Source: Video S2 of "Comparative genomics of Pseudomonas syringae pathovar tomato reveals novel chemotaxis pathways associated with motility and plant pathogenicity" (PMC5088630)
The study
The authors disrupt cheA1 or cheA2, the histidine kinase genes of the two main chemotaxis gene clusters of this tomato pathogen, and test the mutants for motility, chemotaxis and growth in plants.

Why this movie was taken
Plate assays measure how far a colony spreads, but cannot separate loss of movement from loss of directional control, so individual bacteria were watched in liquid. This movie shows strain Pto1108 with cheA1 disrupted, in liquid King's B (KB) rich medium; companion movies show the wild type and the cheA2 disruption mutant. The text says dark-field microscopy at 400x, although the background in these frames is bright. There is one panel, with no fluorescent marker; colours carry no reporter information. No clock or scale bar is printed, and the frame interval is not given. Nothing in the frames labels the larger dark spots and streaks.

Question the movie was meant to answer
Do bacteria with disrupted cheA1 move in liquid, and if so, how do they move and do they change direction?

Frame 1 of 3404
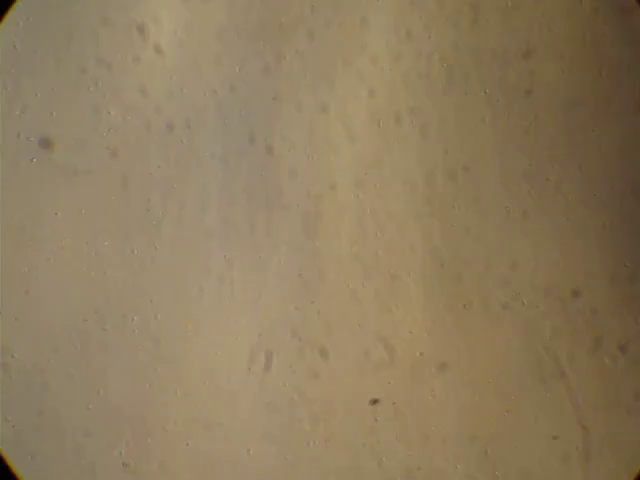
The system is a suspension of *Pseudomonas syringae* pv. tomato, a rod-shaped plant pathogen that swims by rotating flagella at the cell pole, with ions flowing through the motors as the power source. In well-studied bacteria, chemoreceptors control the kinase CheA, which phosphorylates CheY; phospho-CheY then binds the motor switch and reverses its rotation. In polarly flagellated pseudomonads, reversal generally makes the cell back up or turn, so CheA governs direction while the motor itself supplies thrust.

This strain has cheA1 disrupted but still carries cheA2. If CheA1 feeds the flagellar motor, cells should still swim but rarely change direction; if CheA2 does that job, runs and turns should look nearly normal. Loss of swimming altogether would point to a defect beyond steering.

At this moment the cells are dispersed singly through the KB medium: many tiny refractile specks, probably bacteria near the focal plane, are scattered across the field without obvious clumping. They are too small to show flagella or which pole leads. The larger dark spots and streaks are unidentified, perhaps debris or out-of-focus material. One still cannot separate swimming from Brownian jiggling or drift; individual paths over the coming frames must do that.

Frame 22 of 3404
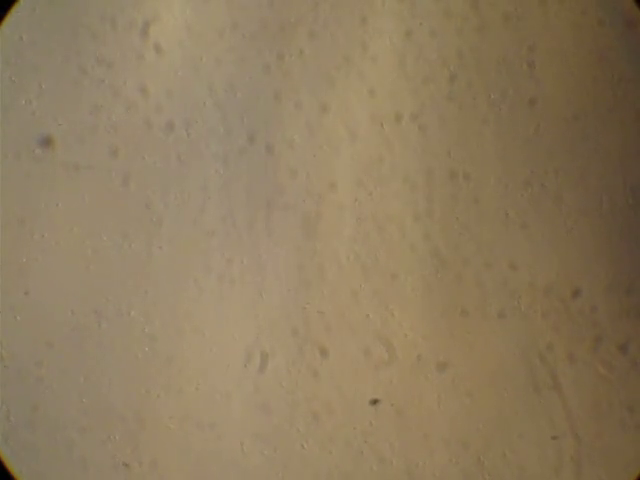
Some of the mutant cells probably change place over this short interval, but the cause of that movement is still open. The first dozen frames keep most refractile specks recognisable, and one beside the large dark spot stays there throughout; the pattern then changes faster up to frame 22. A small focus or slide adjustment could add to that late change, so it should not be read as a burst of swimming.

The larger spots and the long streak stay fixed. They sit at the same places in the companion recording of the *cheA2* mutant, so they are marks on the optics: they show that the camera was steady, but say nothing about flow in the liquid.

If the displacements are active, disrupting *cheA1* has left flagella and motors able to produce thrust, as expected if CheA1 acts elsewhere. Cells swimming in and out of the thin focal plane could also swap the visible specks. The interval is too short to follow a full run or reversal, so directional control remains untested.

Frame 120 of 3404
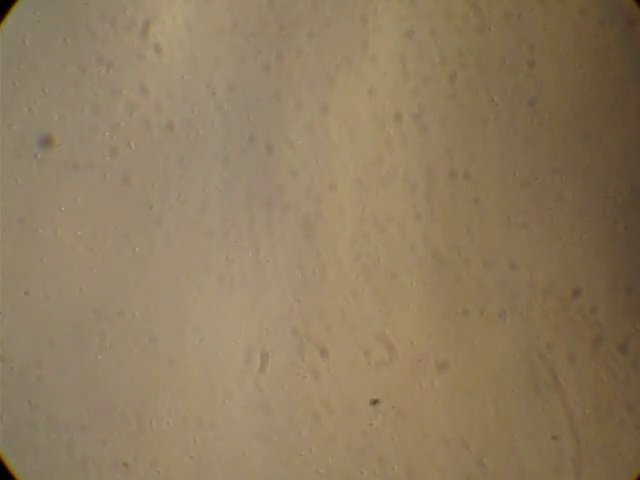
The mutant suspension holds both moving and nearly stationary cells. Early in this interval, between about frames 25 and 49, many refractile specks shift together by roughly one to two speck lengths while the marks on the optics stay put, so the slide was probably nudged; that displacement is not swimming. After it, many specks keep their places, and others move independently among them, a few along straight lines.

Independent movement past neighbours that stay still is hard to explain by a current, which would carry nearby free cells the same way. It favours flagella driving some cells, and working motors would mean that CheA1 is not needed for thrust. The still cells may be stuck to the glass, or free but not swimming.

Steering remains unresolved. Even a cell unable to reverse its motor would slowly veer through rotational diffusion, so only an abrupt turn or back-up along a continuous track would suggest that switching persists, perhaps through CheA2.

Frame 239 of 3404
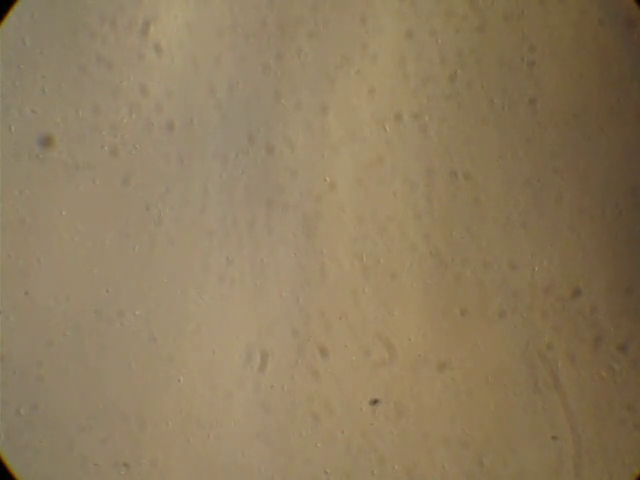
The mutant suspension clearly holds cells that travel and cells that stay put. Beside two fixed marks, one bright cell keeps its place within about a body length for the whole interval, changing its apparent length as if it rocks or pivots, while other cells pass it. What looks like a loose group there is mostly this one cell next to marks on the optics. Other single cells also hold their positions, and about a third of the cells that can be followed move less than one speck length over 30 frames, whereas about a quarter move more than two and a half.

The still cells are probably stuck to the glass, or lack working flagella, which is common in liquid cultures. The travellers head in different directions, which argues against flow and favours motor-driven swimming without CheA1.

Paths can be followed only in short pieces, because cells leave the focal plane, so a run can be seen but reversals remain unresolved.

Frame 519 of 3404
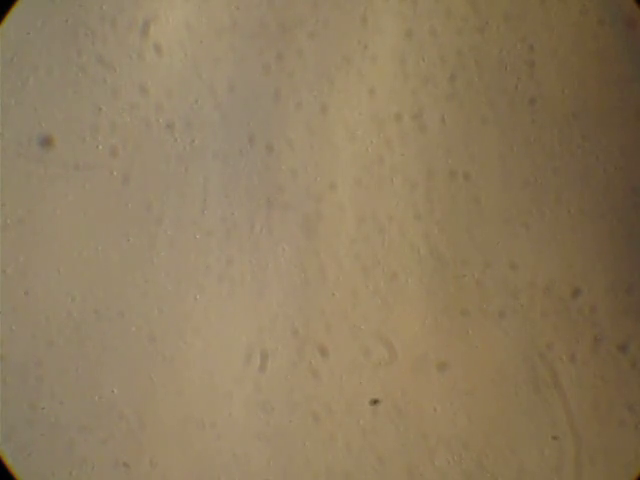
The mutant cells keep swimming through one another for most of this interval, and then the view moves to a different group of cells. Between about frames 343 and 403 one cell runs nearly straight for many body lengths, while close neighbours stay put or go elsewhere; a current would carry them together, so this is best explained by flagellar thrust that does not need CheA1.

Nearly all cells fade at frame 475, and again at 493 to 499, and return within a few frames each time. None of the cells that had been holding their places comes back at its old position, including the bright one beside the fixed marks, while the marks on the optics do not move. The slide was probably moved and refocused, so the loss of those cells is not detachment.

KB here is presumably well mixed, with no deliberate attractant gradient, so even cells with intact chemotaxis should wander without gathering anywhere. The scattered pattern says little about CheA1's role in sensing, and no reversal is clear.

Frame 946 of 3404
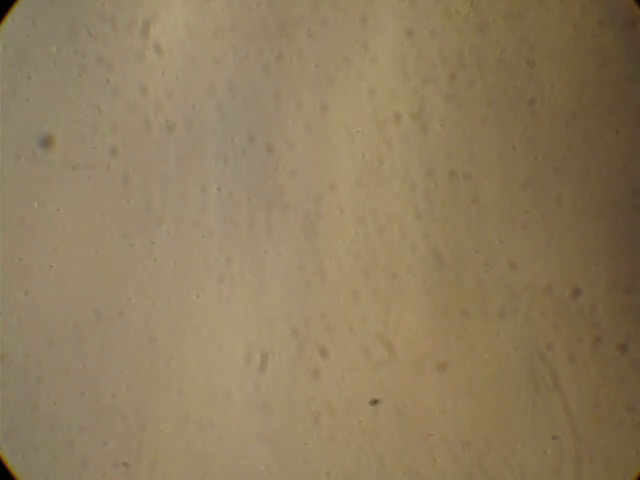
The mutant cells are still exchanging positions, with no sign that the population is settling or clumping. Moving cells continue to pass among others that keep their places: roughly a quarter of the cells that can be followed stay within a speck length over 30 frames, and about a fifth travel well beyond it. One cell beside a fixed mark near the large dark spot holds its place for tens of frames, so not every speck there is a passing swimmer.

Many specks turn from bright to dark around frames 541 to 565 and stay dark. This is probably a small focus change, so the difference in visible cells should not be read as a change in number or physiology.

Persistent independent movement means that the motors have kept their energy supply. Pseudomonads depend largely on respiration for that energy, so oxygen under the coverslip probably has not yet run short. Thrust without CheA1 again separates propulsion from steering; whether CheA2, or spontaneous switching, turns any cell remains unanswered.

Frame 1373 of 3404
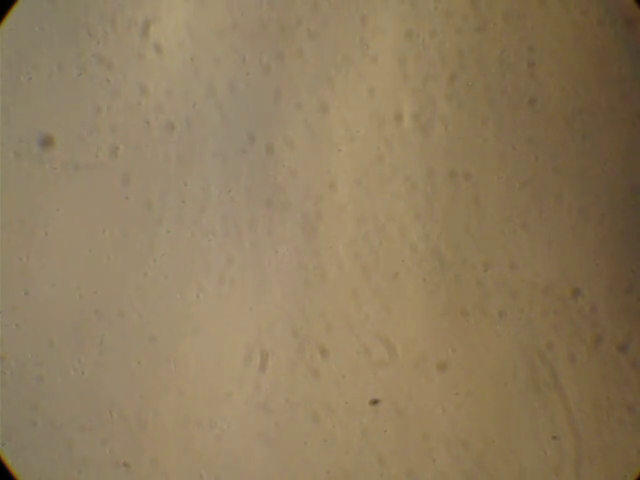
The *cheA1* mutant cells keep moving, with no sign of slowing into a fixed pattern. A quarter of the cells that can be followed still travel well beyond their own length in 30 frames, and some keep a straight course, so thrust is maintained without CheA1. About as many barely move, probably stuck to the glass or not swimming. The one dark speck that never moves in the sparse region is a mark on the optics: it is also present in the companion *cheA2* recording.

A loose handful of cells now lies in the sparse lower part of the suspension, having gathered over the last few dozen frames. Its members shift relative to one another from one moment to the next, so this looks like several cells sharing a small area and focal depth rather than a firm aggregate.

Most specks still have the dark look they took on earlier, so the focus has not visibly returned. Steering remains open: straight pieces of track show runs, but no reversal is clear.

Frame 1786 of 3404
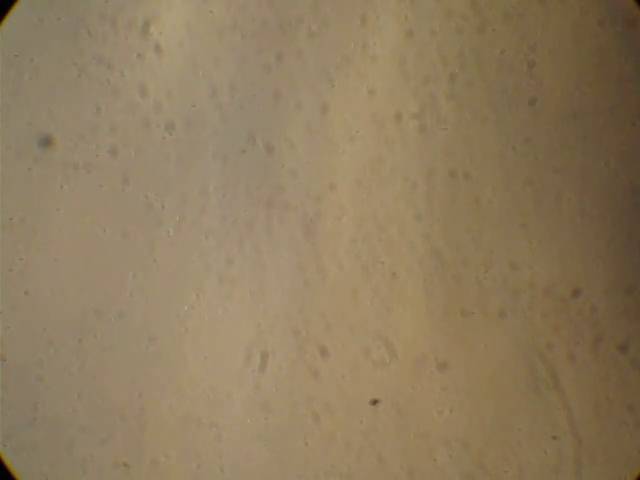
The *cheA1* mutant cells are still swimming past the midpoint of the movie, and the population has neither settled nor clumped. The loose handful in the sparse lower region loosens gradually, and cells are scattered through that area instead, which fits free cells wandering apart rather than a growing aggregate. The dark speck that always stays in place there is a mark on the optics, not a cell.

The shares of travelling and near-stationary cells are much as before, about a quarter each. Runs point in all directions with no overall drift, so a steady current cannot explain the exchange; motors working without CheA1 can. Absolute speed is not known without a scale or clock, so a modest loss of thrust could go unnoticed.

Steering is still open. In *E. coli*, cells lacking CheA rarely tumble, swim smoothly and often circle near glass. A polar pseudomonad that seldom reverses might likewise trace long, smooth arcs. Cells here stay in focus only long enough for short runs, which either kind of swimmer would give.

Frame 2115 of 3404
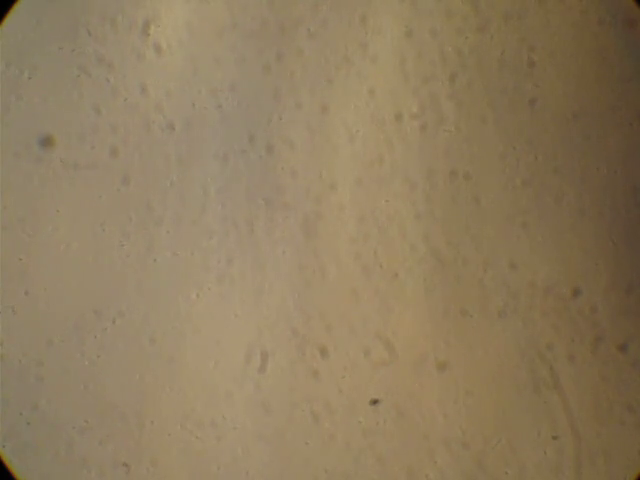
The *cheA1* mutant cells are still exchanging positions, with no net gathering or thinning. The turnover is as fast as before, so the motors driving it have not visibly weakened: close to a quarter of the cells that can be followed still travel well beyond their own length in 30 frames, while a similar share hardly move.

In the sparse lower region, several small specks now lie in a short slanting row. They are separate cells: specks near its two ends were already in place in the frames just before, and others come between them. The row is therefore a chance alignment of slow or stationary cells with passing ones, not a chain of undivided cells and not the trail of one swimmer. Growth could not have made it either, since division takes far longer than the few frames in which it forms.

The row cannot be read as a straight run. Runs do occur elsewhere, but whether these cells reverse between runs remains untested.

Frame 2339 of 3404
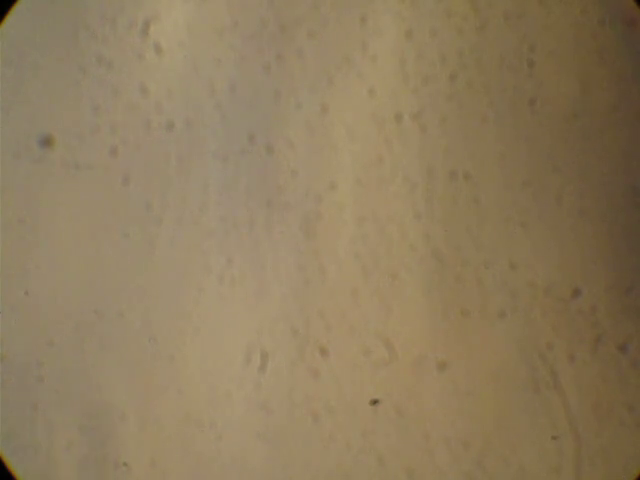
The *cheA1* mutant cells keep moving through most of this interval, and then nearly all drop from view together. The slanting row breaks up within a few frames as its members move at different rates, as expected of separate cells that briefly aligned.

Cells are plainly visible at frame 2329 and almost gone at 2335 and 2339. This is too abrupt and widespread to be death, settling or loss of swimming: cells that stopped swimming would still be visible. Even the cells that had been holding their places vanish, while the marks on the optics stay sharp and still, and a broad, blurred shadow enters the sparse lower region. Together these point to the slide being moved or refocused.

The dark speck in the sparse region stays as distinct as before because it too lies on the optics. The loss of visible cells says nothing about CheA1, thrust or reversals.

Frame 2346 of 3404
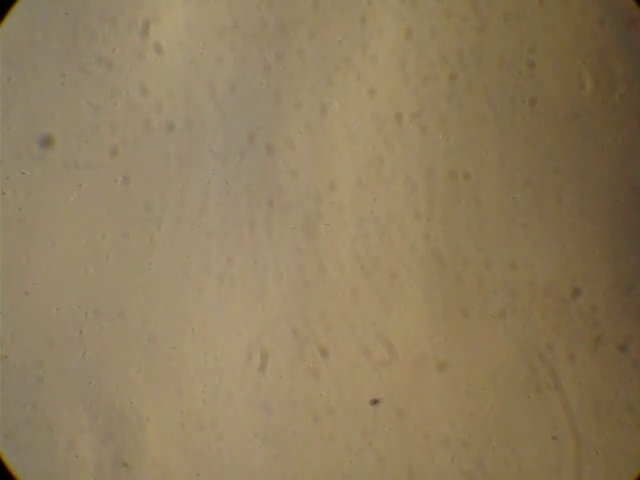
A fresh set of *cheA1* mutant cells comes into view within seven frames, a fraction of a second at an ordinary frame rate. Refractile specks again dot the sparse region, which was nearly blank just before. Neither growth nor settling could restore so many cells this quickly, so they vanished and returned for optical reasons.

None of the cells that had been holding their places before the blank frames is back at its old position, while the marks on the optics are exactly where they were, and the broad shadow remains. The slide was therefore probably moved, and these are mostly different cells, so no track can be carried across the gap.

A few specks are short and elongated, while others are dots. Elongated specks were as common near the start of the movie, so they are no sign of a change in the cells. Rod-shaped bodies at different angles, or shading at their edges, explain them as well as motion smears do. Reversals remain untested.

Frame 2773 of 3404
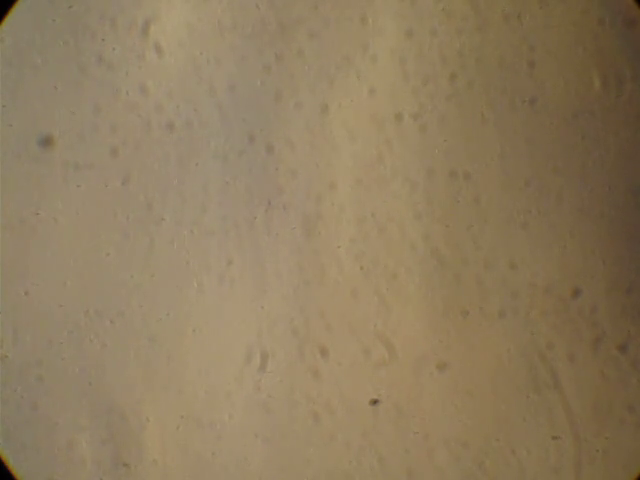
The *cheA1* mutant cells in the new view behave like those before it, with swimmers moving among cells that stay put and no lasting clump. Toward the end of the interval, one cell in the sparse region runs steadily in nearly one direction from about frame 2755, past others that hardly move. Straight pieces of track like this are far more frequent than random jiggling would give, and they point in all directions, so flow is not needed and motors working without CheA1 are the best explanation.

About a third of the cells that can be followed barely change place, and roughly a fifth travel well beyond their own length in 30 frames. The still ones are probably attached to the glass or not swimming. The single dark speck that never moves is a mark on the optics.

A few paths seem to double back, but at those moments another cell is close by and the two could be confused. The frequency of reversals, and any contribution from CheA2, stays unknown.

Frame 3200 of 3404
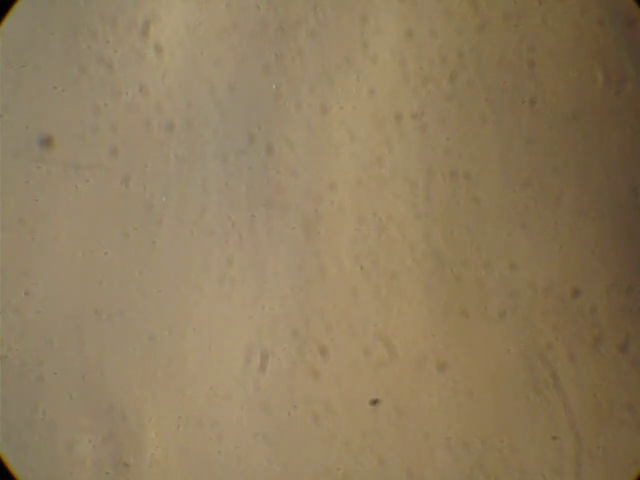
The *cheA1* mutant cells are still moving close to the end of the movie, with no visible gathering. Below the large fixed mark, a few cells lie near one another; two or three of them keep almost the same positions over the last frames of the interval, rocking slightly, while others come and go around them. These are probably attached or non-swimming cells with swimmers passing, so adhesion to the glass cannot be dismissed for the still ones.

At an ordinary frame rate, the recording so far spans roughly two minutes. About a quarter of the cells that can be followed still travel well beyond their own length in 30 frames, as at the start, so the motors have stayed powered, which fits a role for CheA1 outside propulsion. About a third barely move, perhaps a little more than early on, though the change of field could account for that.

Rare reversals would leave long, gently curving runs, and frequent ones would make a cell retrace its path. Tracks are too short here to tell, so whether CheA2 still supports turning remains unresolved.

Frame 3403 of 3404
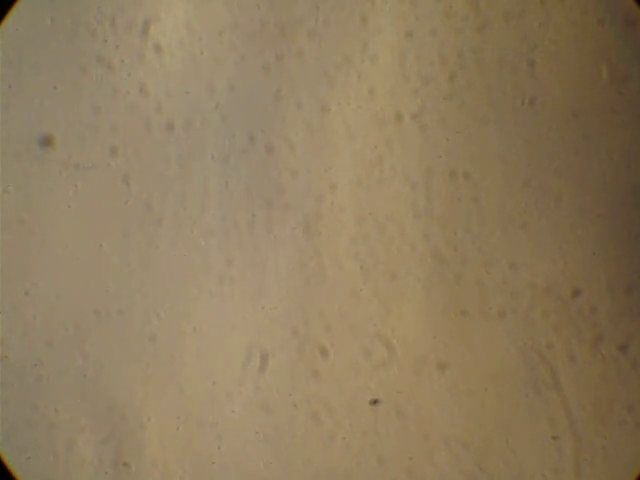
The *cheA1* mutant suspension ends the movie as it began, with dispersed cells, some swimming and some staying put, and no sign of settling or clumping. Below the large fixed mark, one or two cells rock in nearly the same place through much of the interval, and others join them late and shift around them; the blurred marks themselves lie on the optics.

The likeliest explanation is that polar flagella still assemble and turn without CheA1. Straight runs in all directions, past neighbours that stay still, make flow an unlikely cause. Later work supports a minor role for CheA1 in steering: in this pathovar a *cheA1* deletion kept normal chemotaxis in capillary assays and spread somewhat less in soft agar, whereas a *cheA2* deletion abolished both (PMC11253619). No absolute speed is known here, so somewhat slower swimming could go unnoticed.

Whether these cells reverse is not settled, because most stay in focus only for a short run and sharp turns cannot be told from cells crossing. Faster, sharper tracking against wild type would show whether turning is normal, perhaps through CheA2.

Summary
*Pseudomonas syringae* pv. tomato swims with polar flagella turned by ion-driven motors. In well-studied bacteria, CheA phosphorylates CheY, which makes the motor switch direction, so losing the relevant CheA should impair steering but spare thrust. This mutant lacks functional CheA1 but still carries CheA2. In later deletion work on this pathovar, losing CheA2 abolished chemotaxis in capillaries and spreading in soft agar, while losing CheA1 left chemotaxis normal and reduced spreading only partly (PMC11253619).

The movie has no clock; at ordinary frame rates it lasts roughly two minutes. From start to end it shows a mixture: swimmers that run in all directions, and cells that stay put. Many cells shifted together between about frames 25 and 49, probably a nudge of the slide. Cells faded briefly at frames 475 and 493 to 499, and again at about 2335 to 2341; each time the cells that had been stationary did not reappear at their old positions, so the slide was probably moved or refocused and different cells came into view. Around frames 541 to 565 the specks turned from bright to dark, probably a focus change. The larger dark spots lie on the optics, since the *cheA2* recording shows the same ones. No lasting clump formed.

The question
The movie answers that the cells move, and partly how. Many cells with disrupted *cheA1* swim: followed every six frames, some run nearly straight (for example frames 343 to 403 and 2755 to 2797). Straight stretches occurred 212 times, against 12 to 33 when the directions of the same steps were randomised. They covered a median of five to six speck lengths in 36 frames and pointed in all directions. There was no overall drift, and neighbours did not move together, so flow is not the cause. Of the cells followed over 30 frames, roughly a quarter travelled more than two and a half speck lengths and about 30% moved less than one. Brownian motion or attachment may explain those slow cells. By contrast, nearly all cells in the companion *cheA2* recording stayed in place, although many may have been attached there, while wild-type cells swam.

Whether the cells change direction is not settled. Some tracks turn sharply or double back, but with six-frame spacing and other cells close by, none could be confirmed as a reversal. Absolute speed is unknown, and the wild-type movie appears to be at a different magnification, so speeds were not compared.

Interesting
1. Cells that stay put sit beside swimmers. One cell next to two fixed marks held its place from about frame 55 to 457, rocking, until the view changed. They could be attached, or non-swimmers near the glass. Confidence that they are stationary is high, in the cause low. Tracking with a membrane dye and flagellar staining, in wild type and both mutants, would show whether CheA1 affects attachment.

2. The share of travelling cells did not fall by the end, while the near-stationary share was perhaps slightly higher late (about a third, against a quarter early). The motors probably stay supplied by respiration, and some cells may be settling on the glass, but the changed field and focus could explain the rise. Confidence is moderate for the first and low for the second. Speeds measured over time in sealed and aerated chambers, with one field kept fixed, would test this.

3. The *cheA1* mutant swims, whereas cells in the *cheA2* recording hardly move, although a kinase that only steers should not be needed for thrust. Attachment, the chosen field or the growth state could explain the difference, or CheA2 may affect motility beyond steering. Confidence is low. Short-exposure, high-speed imaging of unattached cells of each strain, including a *cheA1 cheA2* double mutant, would separate loss of thrust from loss of reversals.

